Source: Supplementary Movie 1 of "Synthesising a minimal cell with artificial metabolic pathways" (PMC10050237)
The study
The authors build cell-like systems from non-biological membrane vesicles, coupling an enzyme cascade to synthesis of a polymer (polyaniline, PANI-ES) on the vesicle surface, and film how the vesicles respond. No living cells are involved.

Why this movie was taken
It tests the full cascade on a single giant unilamellar vesicle made only of the surfactant AOT (no cholesterol). The bath contains aniline, horseradish peroxidase, glucose oxidase and dissolved oxygen at pH 4.3. From time 0, a micropipette injects D-glucose (100 mM) with AOT micelles (20 mM); a second pipette supplies a counter flow, and the two flows hold the vesicle near the chamber bottom. Glucose starts the reaction; the micelles supply membrane molecules. Phase contrast, 40x objective, single greyscale panel, no fluorescent marker; the vesicle outline is seen directly. The printed clock gives seconds since injection began, from 0 to 132 s. Scale bar 10 µm. The paper does not identify other objects in the field.

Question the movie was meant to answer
Do the size and shape of the target vesicle change after injection starts, and if so, when and how?

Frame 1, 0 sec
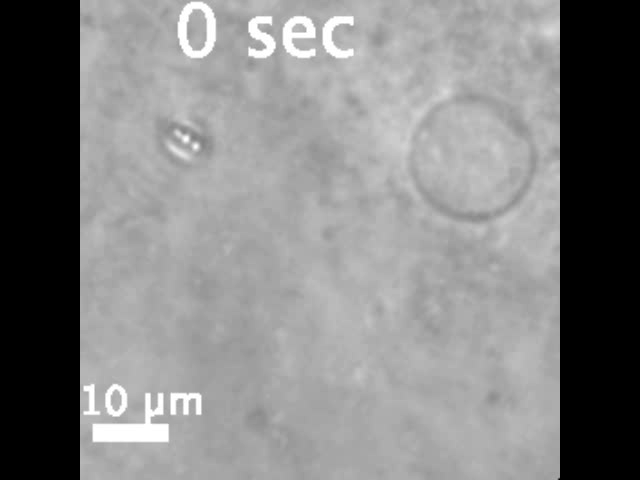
The vesicle is a closed AOT bilayer at rest, waiting for its fuel. AOT is an anionic surfactant, and its sulfonate headgroups give the membrane a negatively charged surface. The bath already holds both enzymes, aniline and oxygen, but no glucose. Once glucose arrives, glucose oxidase should use oxygen to oxidise it and release hydrogen peroxide. Horseradish peroxidase then uses the peroxide to oxidise aniline, which polymerises to PANI-ES against the charged membrane. The injected micelles offer new AOT. In related work the polymer helps the membrane take up AOT, so the cascade acts as a simple metabolism linked to membrane growth.

The experiment asks whether this one vesicle then changes size or shape. Membrane area and enclosed volume need not rise together: if area outpaces volume, a sphere must gain slack and deform, whereas if water and solutes follow, it can enlarge and stay round.

At time 0 the vesicle is nearly spherical, about 16 µm across, with a smooth, unbroken outline and no visible buds or tubes, so it has little visible spare membrane. The thin, faint contour fits one or a few bilayers, though phase contrast cannot count them. No response is visible yet. The small refractile body some distance away is unidentified.

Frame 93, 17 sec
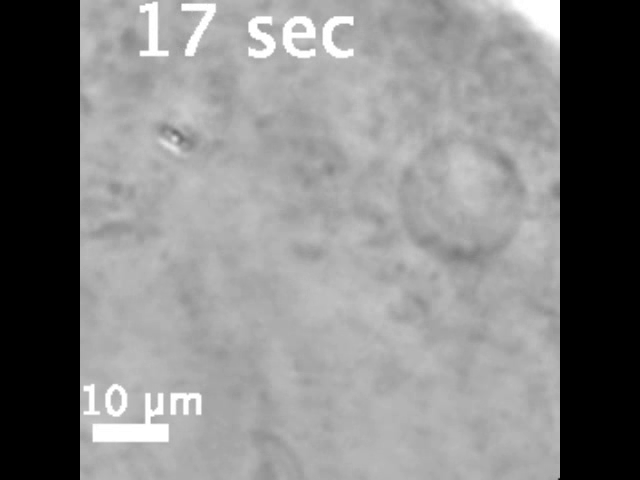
The vesicle has not visibly grown in the first 17 s: it stays round and about 16 µm across, without buds or tubes. A rise in area of a few percent could escape this view, but a large gain would show as a wider sphere or a slack, deformed one. A delay is plausible, since glucose must first mix in and peroxide must accumulate before HRP can make much PANI-ES on the membrane. Micelles may already be reaching the vesicle, but any AOT uptake is too small to see.

The vesicle does move, slowly at first and faster after about 8 s, ending roughly 5 µm away, while the refractile body stays nearly in place until it shifts slightly at the end. The injection and counter flows probably push the vesicle, so this drift is not a membrane response.

By 17 s its contour looks patchy and thicker along one side. The refractile body changes appearance too, so a focus shift is the likelier cause, although early membrane deformation or polymer deposition cannot be excluded.

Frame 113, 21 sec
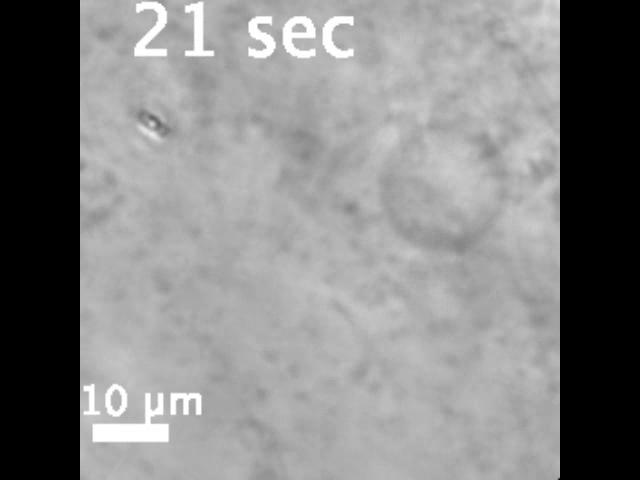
The vesicle still shows no growth or shape response 21 s after injection began. When its equator comes into focus at about 18 to 19 s, the membrane forms a smooth, even, closed circle still about 16 µm across, with no bud, tube or slack at that level. Any AOT taken up so far must therefore be a small fraction of the membrane area, and the cascade is probably still building up peroxide and the first PANI-ES.

That clear view weakens the earlier idea of early deformation or polymer deposition at 17 s, because a lasting deposit should not vanish within a second. The contour turns patchy again by 21 s, most likely because the focal plane has left the equator. Small membranous material above or below the vesicle could add to the mottling.

The vesicle and the refractile body shift about 3 µm together, mostly in the first second, so a stage adjustment or shared flow explains this better than a membrane response.

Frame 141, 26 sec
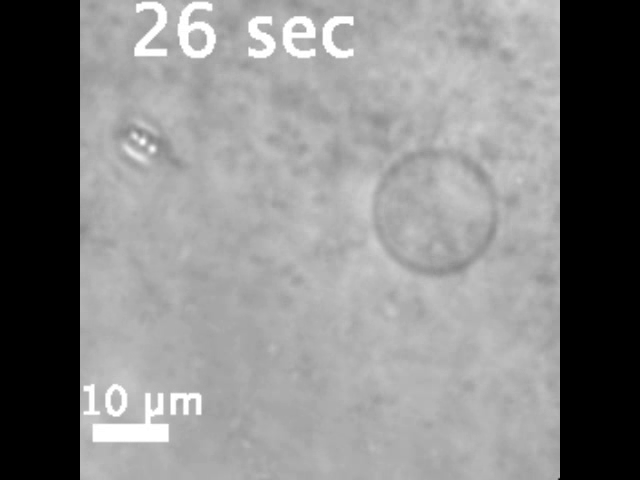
The vesicle has kept both its membrane area and its volume through 26 s, so the cascade still has no visible effect on shape. From 24 s its equator is back in focus and stays there, showing a closed, nearly circular outline about 16 µm across, with no bud, tube or slack. A diameter error of about 2% would hide an area gain of roughly 4%, so slight AOT uptake remains possible. Peroxide and the first PANI-ES may be accumulating, but phase contrast does not report either one.

The patchy outline until about 23 s gives way to this even one within a second, again favouring defocus over a lasting deposit or deformation. A few small specks appear within the lower part of the outline from 24 s. They could lie inside, above or below the vesicle, so they are not evidence of internal budding. The vesicle and the refractile body again shift together by about 3 µm, consistent with stage movement or shared flow.

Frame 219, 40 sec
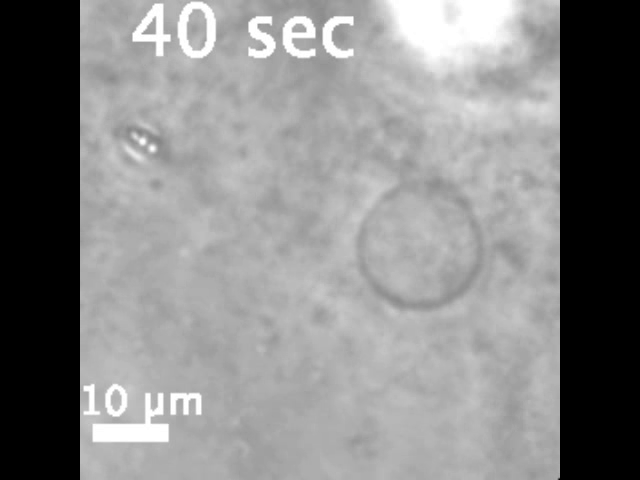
The vesicle remains in its lag phase at 40 s: the membrane stays closed and the outline nearly circular, about 16 to 16.5 µm across, with no measurable gain in size. Any difference from 26 s is within measurement error, so AOT uptake has added at most a few percent of area. The bilayer also shows no shrinkage or rupture, so micelle exposure is not visibly dissolving it. The cascade is probably still accumulating peroxide and PANI-ES, or local micelle delivery remains low; this view cannot separate these.

The vesicle drifts about 5 µm, mostly between 28 and 35 s, then slows. The refractile body stays put, so local flow moving the free vesicle is likelier than a stage shift here.

The far-side contour looks fainter and slightly uneven from 37 s, facing mottled background and, by 40 s, a large, bright, unidentified object. That object also comes and goes earlier, and its glare may disturb contrast, so the unevenness is not yet evidence of membrane slack or budding.

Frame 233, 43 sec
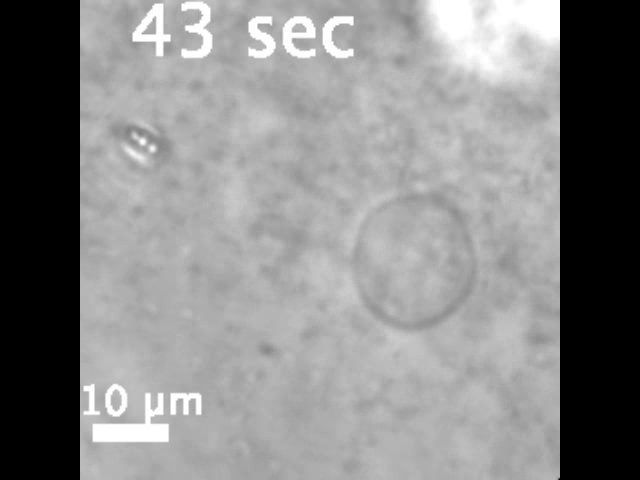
The vesicle now begins to depart from a sphere. By 43 s the membrane has stretched into a slightly egg-shaped outline, about 17.5 µm long and 15.5 µm wide, where it was close to 16.3 by 15.6 µm at 40 s. The elongation develops gradually from about 41 s, and the outline stays smooth and closed, without a bud or tube.

Such mild elongation needs very little spare membrane: at constant volume, less than 1% extra area would suffice. AOT uptake outpacing water entry could supply it, perhaps aided by PANI-ES on the surface, and would end the lag phase. Bending a slack membrane costs little energy, so flow could also be pulling it out of round. The vesicle drifts about 2 µm while the refractile body stays put, roughly along its long axis and away from the bright object, which keeps flow a live alternative. Persistent or growing deformation would favour added area; a return to round would favour flow.

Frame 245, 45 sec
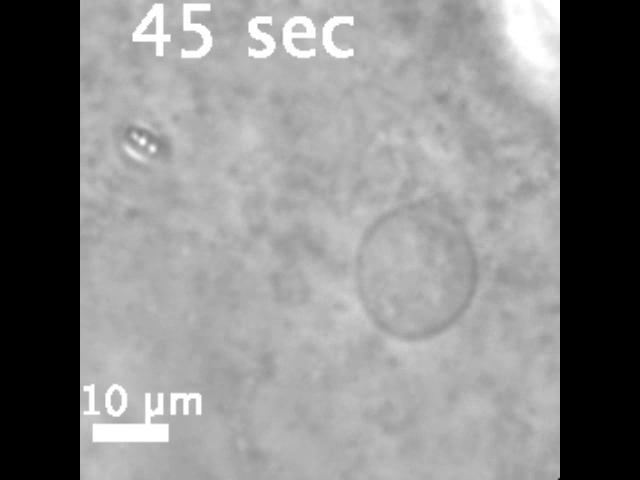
The vesicle holds its mild elongation without visibly gaining size: the membrane remains closed and smooth, about 18 by 16 µm, with small changes in roundness within measurement error. Lasting through 45 s makes a momentary flow distortion less likely, but drift continues at about 1 µm while the refractile body stays put, so flow could still be sustaining the shape. If volume is constant, the membrane needs under 1% extra area, so AOT uptake can be minimal.

A faint, thin line rises several micrometres from the pole facing the bright object, clearest at about 44 s and hard to follow by 45 s. It could be a membrane tube or tether, which would absorb excess area with little volume and pull the pole outward. Its attachment is unresolved, and it could be background material. The contour at that pole also looks weak and partly doubled at 45 s, from either local folding or membrane tilted out of focus; budding is not established.

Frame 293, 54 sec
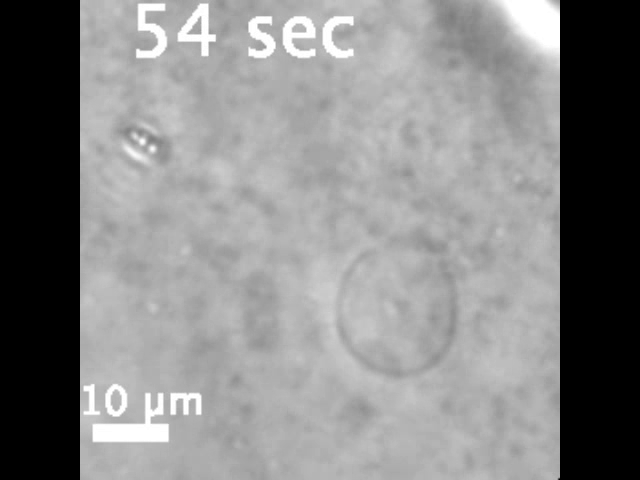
The membrane is now behaving as if slack: the vesicle changes contour over seconds with little change in size. From an egg shape, it becomes more angular with a flattened flank by about 48 s, tapers toward the bright object at about 50 to 53 s, then returns to a blunter oval by 54 s. Throughout, it stays closed and about 18 µm long by 15 to 16 µm wide. A taut sphere could not flatten and taper like this, so the bilayer probably has slight excess area over its enclosed volume, perhaps from AOT uptake outpacing water entry. Slack of about 1% would suffice for these shapes. If the vesicle is round in section, its total area is already about 5% above the starting sphere, with volume up by a similar small amount, though slight flattening would look the same.

Flow still matters: the vesicle drifts 5 to 6 µm away from the bright object while the refractile body stays put, and drag could draw out the tapered pole. Flow can reshape slack membrane but need not have created the slack.

The possible tether does not persist as a continuous line, which weakens that reading. Faint material near the tapered pole changes between views, and the pole is patchy at 54 s, so no bud is established.

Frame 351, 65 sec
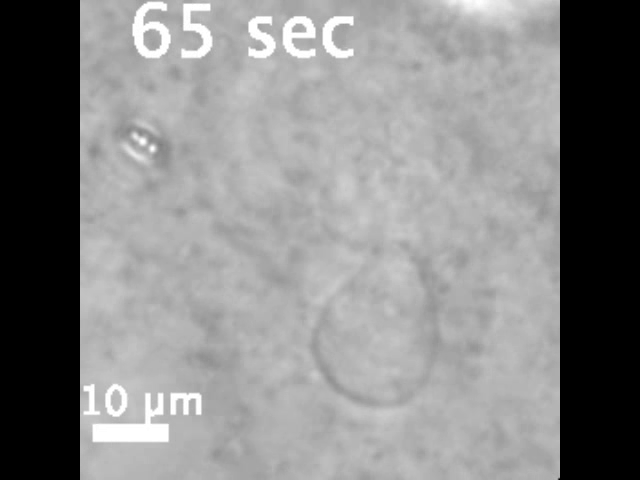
The vesicle now lengthens into a pear, its clearest shape change so far. The membrane measured about 18.5 by 15.5 µm until 58 s, became longer by 59 s, and reached about 20 to 21 µm by 61 s. Length then varies within error while the taper sharpens by 65 s.

Simple stretching at fixed area and volume should narrow the vesicle, yet its widest part stays at 15.5 to 16 µm. If the pear is round in section, its membrane area is about 15% above the starting sphere and its volume nearly a fifth above. AOT uptake, perhaps aided by PANI-ES, could supply the area, but so large a water entry within seconds seems unlikely. The slack vesicle has therefore probably flattened or tilted somewhat, which would inflate both figures. The taper itself is sturdier evidence: a pear needs more spare membrane than the earlier oval.

The rounded end moves about 4 µm while the tapered pole lags, and the refractile body stays put. Flow drag or an unseen attachment could therefore orient the taper. The pole's contour is faint among mottled material, and no neck or separate daughter vesicle is visible.

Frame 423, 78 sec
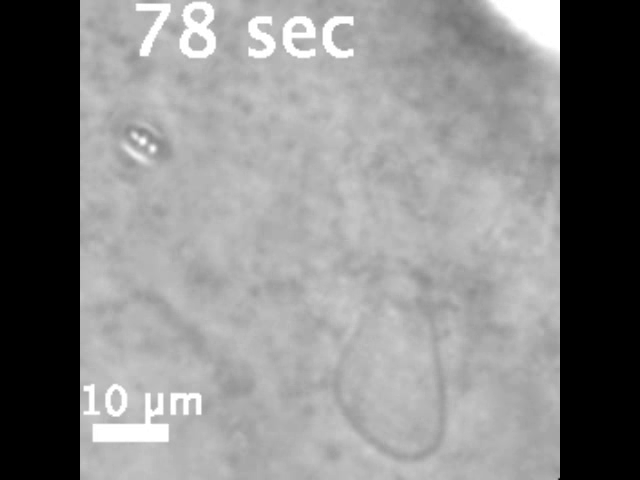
The vesicle now stretches into a longer, narrower pear. Its width falls from about 16 to 13.5 µm by 71 s while its length rises from about 21 to 24 µm. It then stays about 14 µm wide and reaches roughly 25 µm long by 74 to 76 s. Narrowing with lengthening is what redistributing slack membrane would produce, so this step need not reflect new AOT. Relative to the starting sphere, the 71 s shape still implies about 10 to 15% more area, with a smaller apparent volume gain near measurement error. This favours AOT uptake, probably aided by PANI-ES, outpacing water entry.

The rounded end advances about 5 µm by 71 s and 2 µm more by 78 s. The tapered pole lags and, after 71 s, stays within about half a micrometre of one place, as does the refractile body. The vesicle is therefore being drawn out rather than carried, most simply by flow pulling slack membrane against a held pole. A curved line meets that pole at about 66, 70 and 75 s and could be adhering membrane, although its attachment is unresolved.

By 78 s the tapered pole fades into patchy material that could be folded membrane, making total length uncertain. No neck or daughter is resolved.

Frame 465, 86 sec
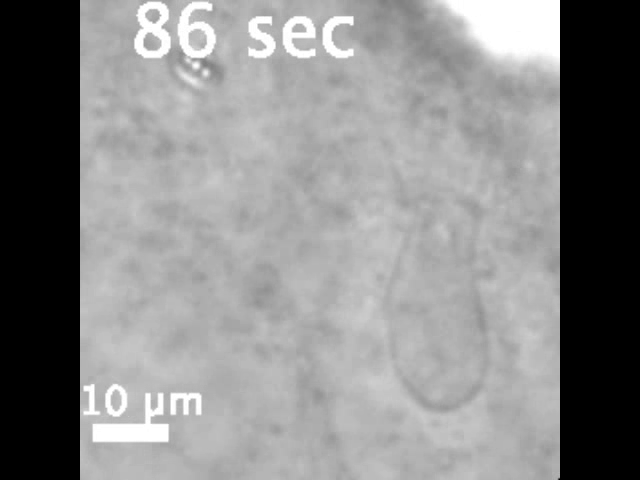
The vesicle now turns from a pear into a longer club, as its narrow end blunts and broadens. Until 81 s the membrane tapers to about 6 or 7 µm at its tip, with an angular flank. From 82 s its sides straighten, and by 86 s the rounded half is about 12.5 µm wide, the extension 8 to 9 µm wide almost to its tip, and the whole vesicle about 28 µm long.

Most of the extension was already 8 to 10 µm wide at 81 s, so the new shape mainly redistributes membrane and fluid toward the tip. If round in cross-section, it needs roughly a fifth more area than the starting sphere at close to the original volume. That is little above the value a few seconds earlier, so it supports earlier AOT uptake, probably aided by PANI-ES, without showing a fresh gain. Poor focus from 82 to 85 s hides how the tip changed.

The rounded end barely moves until 84 s, so drift is not needed for this reshaping; the later 10 µm jump is shared with the refractile body. A faint line beside the extension could be a tether or folded membrane. No closed neck or daughter is resolved.

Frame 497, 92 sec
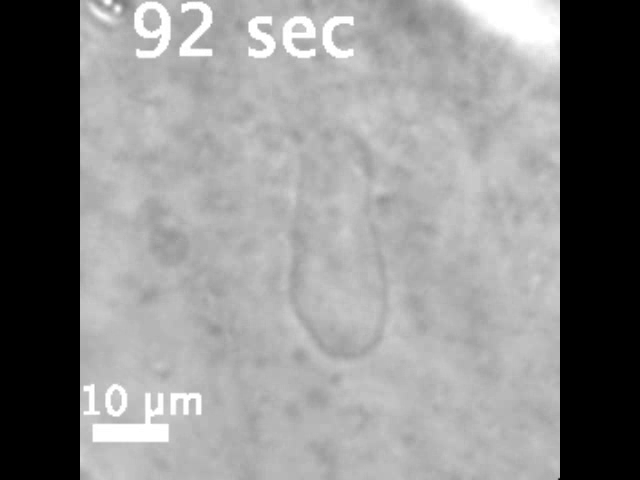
The vesicle now holds its club shape, and its once-blurred far end proves to be part of the same membrane. At 90 s that end resolves as a broad, nearly closed cap, so the extension is probably a wide lobe continuous with the rounded half, not a fan of loose folds. The whole vesicle is about 29 to 30 µm long, with the rounded half 12 to 13 µm wide and the extension about 9 µm. The 2 µm gain over 86 s is within the uncertainty of the earlier blurred pole. If round in section, it still has roughly a fifth to a quarter more area than the starting sphere, consistent with sustained AOT uptake.

A shallow one-sided waist at 90 s softens by 92 s, so slack membrane is flexing and no lasting neck has formed. The roughly 14 µm jump is shared with the refractile body, so flow has not visibly carried the vesicle. The faint line at 86 s no longer shows, weakening the tether idea. A dark speck beside the extension is unidentified.

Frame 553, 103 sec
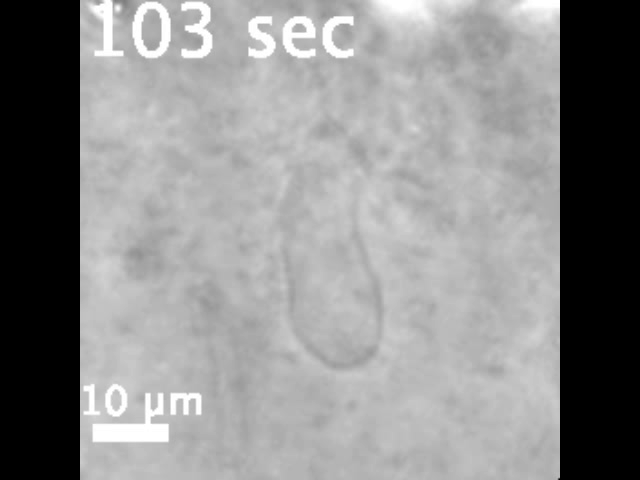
The vesicle now flexes as a soft, slack club without clearly growing or dividing. While the far cap can be followed, to about 99 s, it stays roughly 30 to 32 µm long and 12 µm wide. The variation in length is within the uncertainty of that faint pole, so AOT uptake may have slowed, or may continue below what this view can measure.

The membrane instead redistributes its spare area. A shallow one-sided indentation at about 96 s smooths into a tapered oval by 97 s. One flank of the extension then bows outward while the opposite flank becomes mildly concave, which persists through 103 s. The membrane bends easily, and nothing here holds a waist long enough to become a closed neck.

The rounded end advances only about 1 µm while the refractile body stays nearly put, so flow displaces the vesicle little, though it may still bend it. By 103 s the far pole dissolves into mottled material, from defocus or membrane folding; its apparent shortening is not evidence of membrane loss.

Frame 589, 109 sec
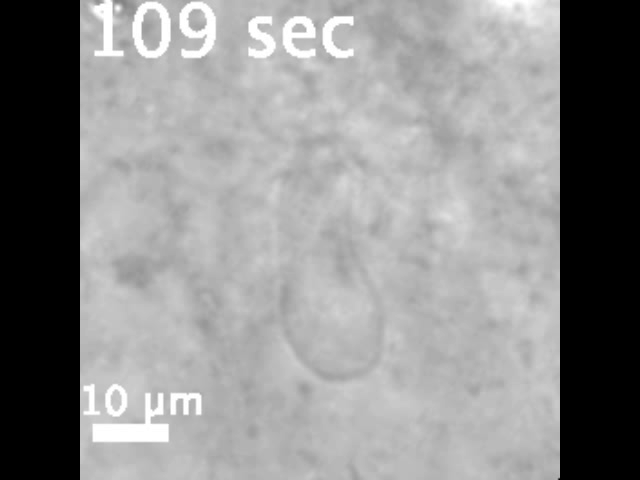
The vesicle first straightens into a longer club, then pushes more of its contents into the rounded half. From 103 to 106 s the membrane lengthens to roughly 32 to 33 µm while the rounded half narrows slightly, to about 11 µm. The far cap is faintly closed at 106 s, so the shortening suspected at 103 s was not membrane loss. This trade of width for length needs no new AOT.

By 108 s the rounded half has widened to about 13.5 µm, and one flank slants inward toward a dark streak, still present at 109 s. The slack bilayer may be folding into a one-sided waist, with fluid shifting out of the extension. However, the opposite flank continues faintly past the streak, so tilt of the extension out of focus could look similar. No closed neck or separate daughter is resolved.

The rounded end advances about 2 µm by 107 s, while the refractile body stays put and the far cap, visible at 106 s, has not followed. The vesicle is thus being drawn out from one end rather than carried whole, which fits flow acting on slack membrane whose far end is held or shielded.

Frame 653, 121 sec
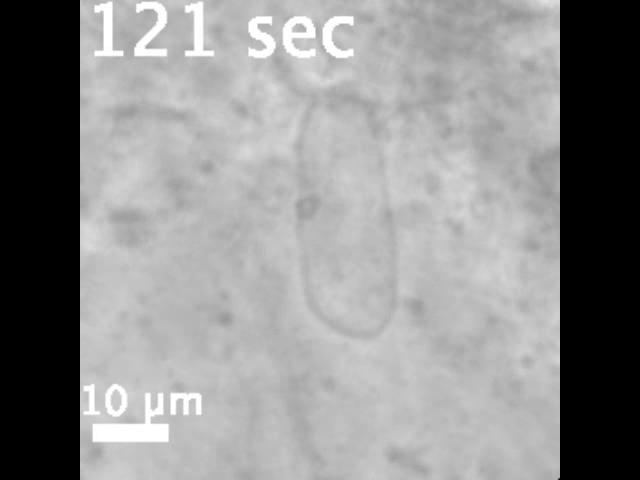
The vesicle evens out from a club into a nearly straight-sided capsule, without dividing. The dark streak at 109 s does not develop into a neck: from 112 s the inward-slanting flank straightens, and by 117 s one closed contour with a rounded far cap encloses both halves. That streak was therefore a transient fold or, more likely, tilt out of focus, not the start of fission.

Length stays near 31 to 32 µm, while the former extension widens from about 9 µm at 107 s to roughly 11 µm and the rounded half measures about 12 µm. If the membrane were round in section, this would need about 40% more area than the starting sphere and about 30% more volume. Gaining that much volume in some 10 s is hard to explain when the injected solution adds solute outside and should, if anything, draw water out. The slack club has more likely flattened, or turned a broader face to the view, so this widening is weak evidence for further AOT uptake.

A ring-like body about 3 µm across sits at one flank by 119 s and remains at 121 s. It could be a small adhering vesicle, a bud, or overlying debris. Lines meeting the far cap may be neighbouring membrane. The jump between 115 and 117 s is shared with the surroundings, so it is not a vesicle response.

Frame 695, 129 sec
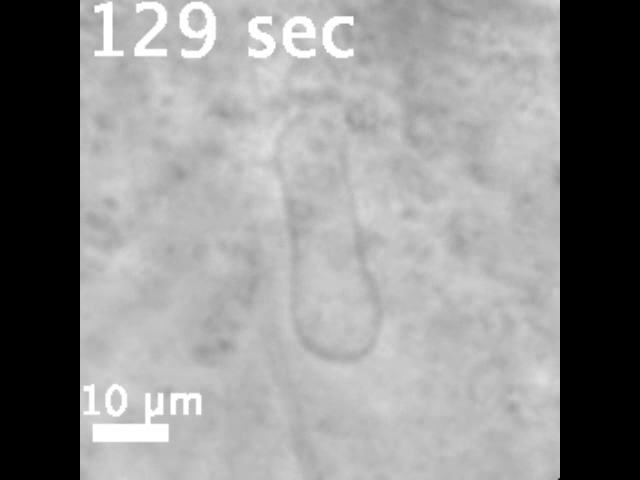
The vesicle draws back from a capsule into a longer club, with its contents favouring the rounded half. From 121 to 125 s the membrane lengthens from about 32 to 34 µm as the rounded end advances about 3 µm and the far part lags. The extension narrows from 11 to about 9 µm, while the rounded half settles near 11 µm. Flow or a hidden attachment probably stretches the slack bilayer.

A round cross-section now implies roughly a quarter more area than the starting sphere, at about its original volume. The broad outline of 121 s disappears within seconds, as expected if a flattened or tilted vesicle has turned or rounded up. The sturdier reading is area gained earlier with little volume gain.

A shallow waist at 124 to 128 s, beside the ring-like body, largely straightens by 129 s without becoming a neck. That body blurs into a dark patch, so a growing bud is not supported.

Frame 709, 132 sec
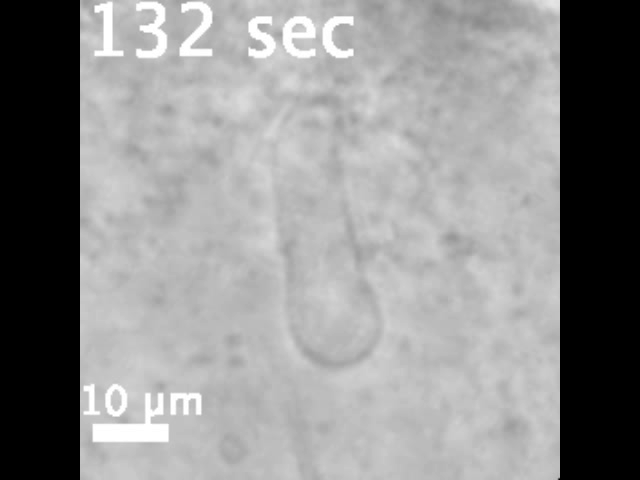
The vesicle ends the movie as a long, slack club, shifting more of its contents into the rounded half without dividing. The membrane stays about 34 to 35 µm long, while the rounded half widens from about 11 to 12 µm, mostly in the last second, and the extension narrows near its far cap from about 8.5 to 8 µm. These changes are close to measurement error and need no new AOT. A small loop at the far cap at about 131 s gives way to a simple arch, so a fold or overlying material is likelier than a bud.

If round in section, the club has roughly a quarter to a third more area than the starting sphere at near its original volume. The movie thus shows a lag to about 40 s, then elongation into a pear and a club. AOT uptake outpacing water entry explains this best; PANI-ES assistance is inferred, and flow probably helps set the shape.

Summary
The vesicle is a closed AOT bilayer exposed to fuel and membrane supply together. Injected glucose lets glucose oxidase make hydrogen peroxide, and horseradish peroxidase uses it to polymerise aniline into PANI-ES on the anionic surface. The micelles offer AOT. None of this chemistry is visible here; only the membrane's shape is.

From 0 to 40 s the vesicle stays nearly spherical, about 16 µm across. It becomes slightly egg-shaped at 41 to 43 s and flexes like a slack membrane by 48 to 54 s. It lengthens into a pear from 59 s, reaching about 25 µm by 74 to 76 s, and becomes a club from 82 to 86 s. The club flexes and stretches to about 34 to 35 µm by 132 s, remaining one vesicle.

If round in section, the final shape has roughly a quarter to a third more area than the starting sphere at about its original volume. AOT uptake outpacing water entry fits best. Flow probably helps to set the shape, drawing out the rounded end while the far end stays nearly in place.

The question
Both size and shape change, but the movie answers only partly. Shape and its timing are clear: the vesicle is nearly spherical through 40 s, mildly elongated by 43 s, a pear by 65 s and a club from 86 s to the end. Length roughly doubles while the widest part narrows from about 16 to 12 µm.

Size is less certain. A larger membrane area at little-changed volume is likely, but one focal plane hides depth. Tilt or flattening probably inflates some outlines: the apparent volume rises by nearly a fifth at 62 to 65 s and about a third at 117 to 121 s, then falls back each time. The far pole often blurs, as at 103 s. Without a control lacking glucose, enzymes or micelles, this single movie cannot show which component causes the change.

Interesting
First, the response starts after about 40 s. The delay could be peroxide and PANI-ES building up, or simply slow local delivery of micelles. In a companion movie, an AOT-cholesterol vesicle already carries a bulge at time 0 and has become two touching spheres by about 20 s, so a long lag is not fixed by the cascade; its membrane and micelle recipe differ, however. Adding dye to the injection, varying enzyme levels and omitting glucose would separate these causes.

Second, area seems to rise without matching volume. Water entry may be osmotically limited; the injected solution, if hyperosmotic, could even draw water out and create slack. External glucose alone turns spherical phospholipid vesicles prolate (PMC8785185), so osmosis could contribute to the early oval. Confidence is moderate, but a sphere that only deflates gains no area, and the later club needs more area than the sphere had. Confocal stacks with a membrane dye and an enclosed volume marker, plus an osmotically matched inert sugar, would test this.

Third, one end is held while the other moves. The far pole stays within about half a micrometre from 71 to 84 s, and within about 1 µm from 90 to 107 s, while the rounded end advances about 3 and 4 µm. A hidden attachment under flow is a reasonable guess; stopping or reversing the flow would test it.

Fourth, waists at 96 and 124 to 128 s relax instead of closing. In related work AOT vesicles grow on AOT micelles, but reproduce only when cholesterol makes the bilayer asymmetric and gives it negative spontaneous curvature (PMC9224789). This cholesterol-free membrane probably lacks the curvature that stabilises a neck.

